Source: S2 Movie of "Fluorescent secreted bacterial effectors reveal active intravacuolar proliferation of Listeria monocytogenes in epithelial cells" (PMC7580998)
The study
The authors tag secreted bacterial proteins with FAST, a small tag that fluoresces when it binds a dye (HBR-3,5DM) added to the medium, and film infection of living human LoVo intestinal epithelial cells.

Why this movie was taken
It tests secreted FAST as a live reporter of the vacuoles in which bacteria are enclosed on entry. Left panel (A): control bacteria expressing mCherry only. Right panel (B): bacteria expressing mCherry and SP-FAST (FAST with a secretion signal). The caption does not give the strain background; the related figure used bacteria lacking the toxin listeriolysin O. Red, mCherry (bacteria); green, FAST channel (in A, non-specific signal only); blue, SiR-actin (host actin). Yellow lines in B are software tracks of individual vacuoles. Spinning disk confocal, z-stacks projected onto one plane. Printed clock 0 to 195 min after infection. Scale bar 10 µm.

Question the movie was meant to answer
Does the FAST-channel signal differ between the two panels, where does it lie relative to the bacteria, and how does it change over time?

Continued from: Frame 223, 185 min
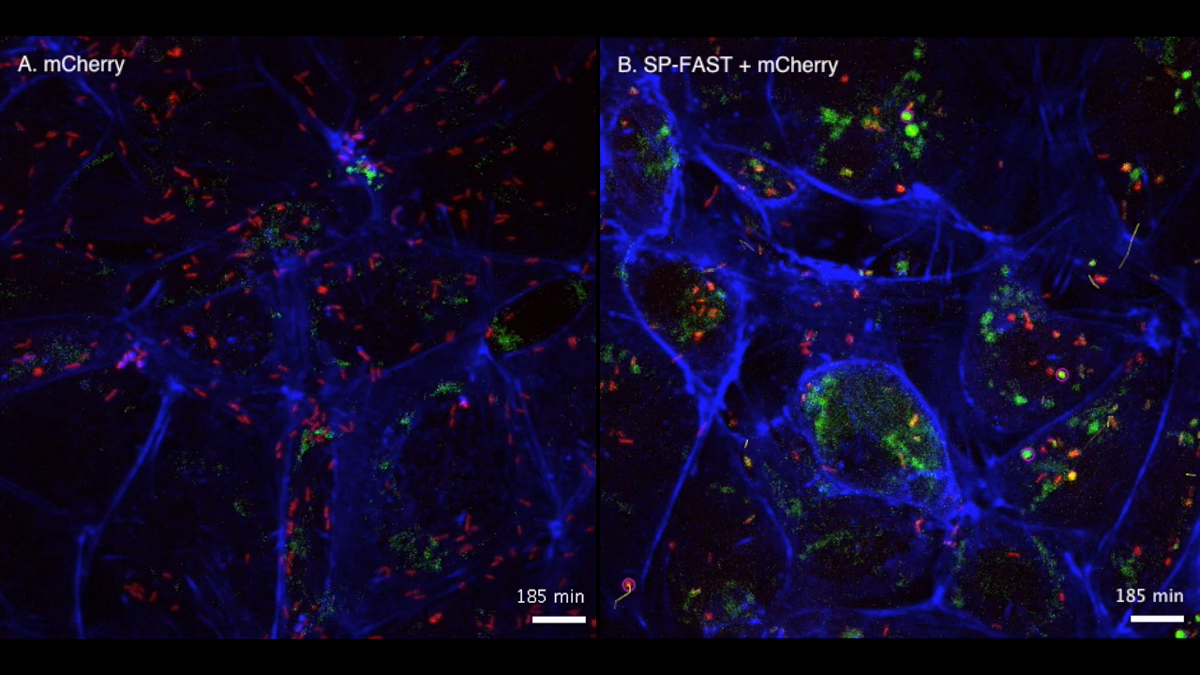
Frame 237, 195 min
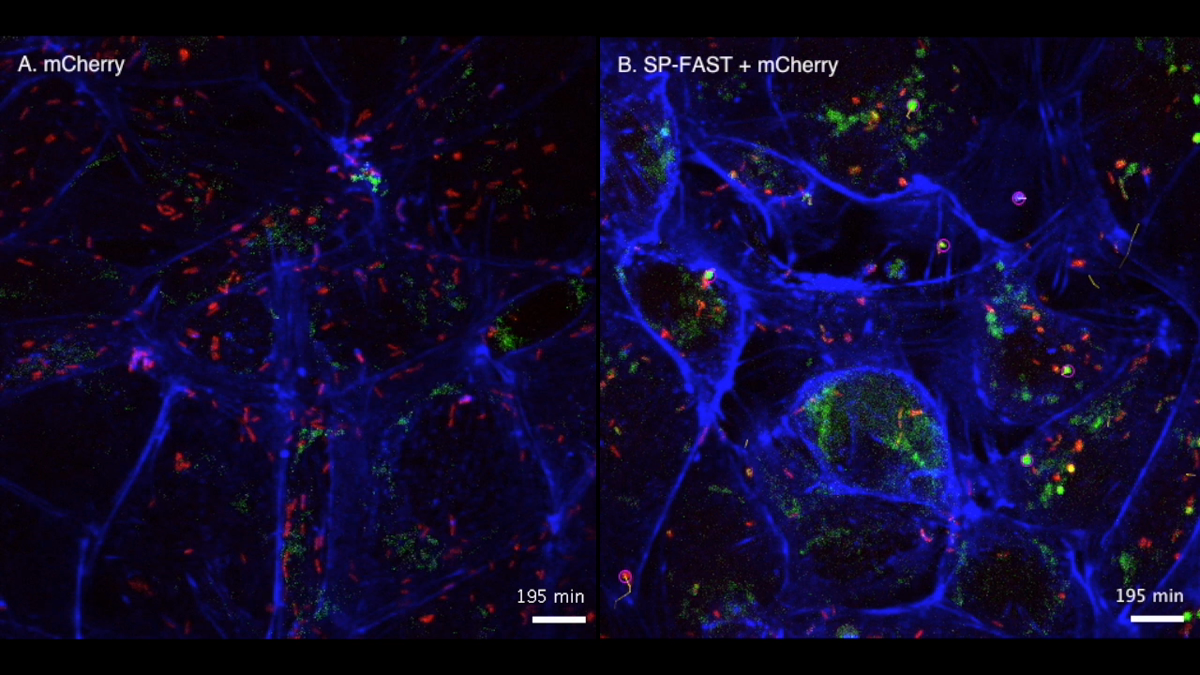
By the end of the movie, SP-FAST bacteria are still forming and losing separate compartments. At the upper edge of the small, heavily infected cell, FAST collects beside mCherry by 190 min and becomes a bright, compact pool at 195, probably in a newly sealed vacuole. Another appears by 195 in the actin-poor zone that has widened to about 16 µm between two actin cables, perhaps thinned or retracting cell margin. Of the two bright bodies noted at 185, one is gone by 190 while its tracked neighbour persists.

One right-hand pool dims at 190 and is bright again at 195, through refilling, movement in depth or signal variation, another sign that a loss in one sample need not be rupture. The lower-corner bacterium remains mCherry-positive with little FAST 20 min after losing its tag, which still favours rupture. One newly tracked object above this zone shows mainly mCherry and SiR-actin, so a track alone does not prove a vacuole.

By now about a third of B's bacteria carry FAST, down from about two thirds early on, as expected if bacteria increasingly lie where tag dilutes away. Control bacteria are about as abundant, some overlapping actin, yet at most 1% pass the same test and none forms a comparable pool. The bright, transient pools therefore need SP-FAST; because the control makes no FAST at all, it does not by itself test secretion. Diffuse host patches occur in both panels.

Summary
*Listeria* enters epithelial cells inside a host-membrane vacuole. Exported FAST can build up there while the membrane is closed and dilutes if it opens; mCherry stays in the bacterium as a position marker. At 0 min few bacteria were present, and host cells in both panels already had diffuse FAST-channel patches. SP-FAST bacteria first carried overlapping signal at 30–50 min, and compact pools formed from 50–55 min. The clearest held through 85 min and collapsed by 95, leaving an mCherry bacterium in place; that bacterium then moved about 10 µm and regained weaker, rod-shaped FAST. From 90 to 195 min, other pools appeared and disappeared out of step, lasting from about 10 min to about an hour. Sealing followed by rupture is the simplest reading, but no membrane is labelled. A bacterium at B's lower corner lost FAST by 175 min yet was still tracked, with mCherry, at 195 min. Some losses reversed within 5–15 min, so not every dimming is rupture. Bacteria multiplied or kept arriving in both panels, reaching similar numbers.

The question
Yes, the panels differ. Control bacteria remain mCherry-only apart from rare overlap with background: at most about 1% counted as FAST-positive in any period. In B about two thirds did at 50–75 min, falling to one third by 170–195 min as bacteria accumulated. FAST in B lies on or beside bacteria, as compact pools from 50–55 min and as weaker rod-shaped overlap, and individual pools appear, persist and vanish (55–95, 115–140, 155–175 min). Diffuse host patches occur in both panels, though brighter in B, and some flash without bacteria (10, 35 min). The movie answers clearly whether the signal differs and changes over time, but only partly where it lies: the projection cannot distinguish vacuole lumen from bacterial surface, and the control lacks FAST altogether, so it shows dependence on SP-FAST rather than on secretion. In the authors' longer movie of SP-FAST infection, whole host cells fill with FAST only from about 9 h, so tag released this early is probably too dilute to see. Some losses may reflect movement, refilling or track errors, so rupture is inferred.

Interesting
1. Control bacteria increasingly overlap SiR-actin late on (165–195 min), in clusters near cell borders. This could mean cytosolic bacteria recruiting actin through ActA, or bacteria sitting on cortical actin. Confidence is low to moderate. An ActA mutant, with unprojected z-stacks, would test it.

2. A round FAST body swells from about 1.9 to 2.5 µm between 155 and 165 min with an mCherry bacterium against its edge, then is missing at 175; similar bodies touch bacteria at 180–185. It could be a spacious vacuole with the bacterium at its side, or a host organelle collecting dye. Confidence is low to moderate. A vacuole or lysosome membrane marker, and bacteria expressing FAST without the secretion signal, would separate these.

3. The bacterium that lost its round pool by 95 min regained rod-shaped FAST and kept it to 160 min. Tag held at the bacterial surface, a resealed tight compartment, or FAST not yet exported could explain this. The regain is fairly certain, its cause is not. A non-permeant FAST dye and a membrane-damage marker such as galectin-3 could test it.

4. Infection looks uneven: one small host cell in B and the right-hand cells accumulate bacteria while some neighbours hold few. Easier entry, local replication or spread from a neighbour could explain the load. Gentamicin after a short infection pulse, E-cadherin staining and lineage tracking could test this.

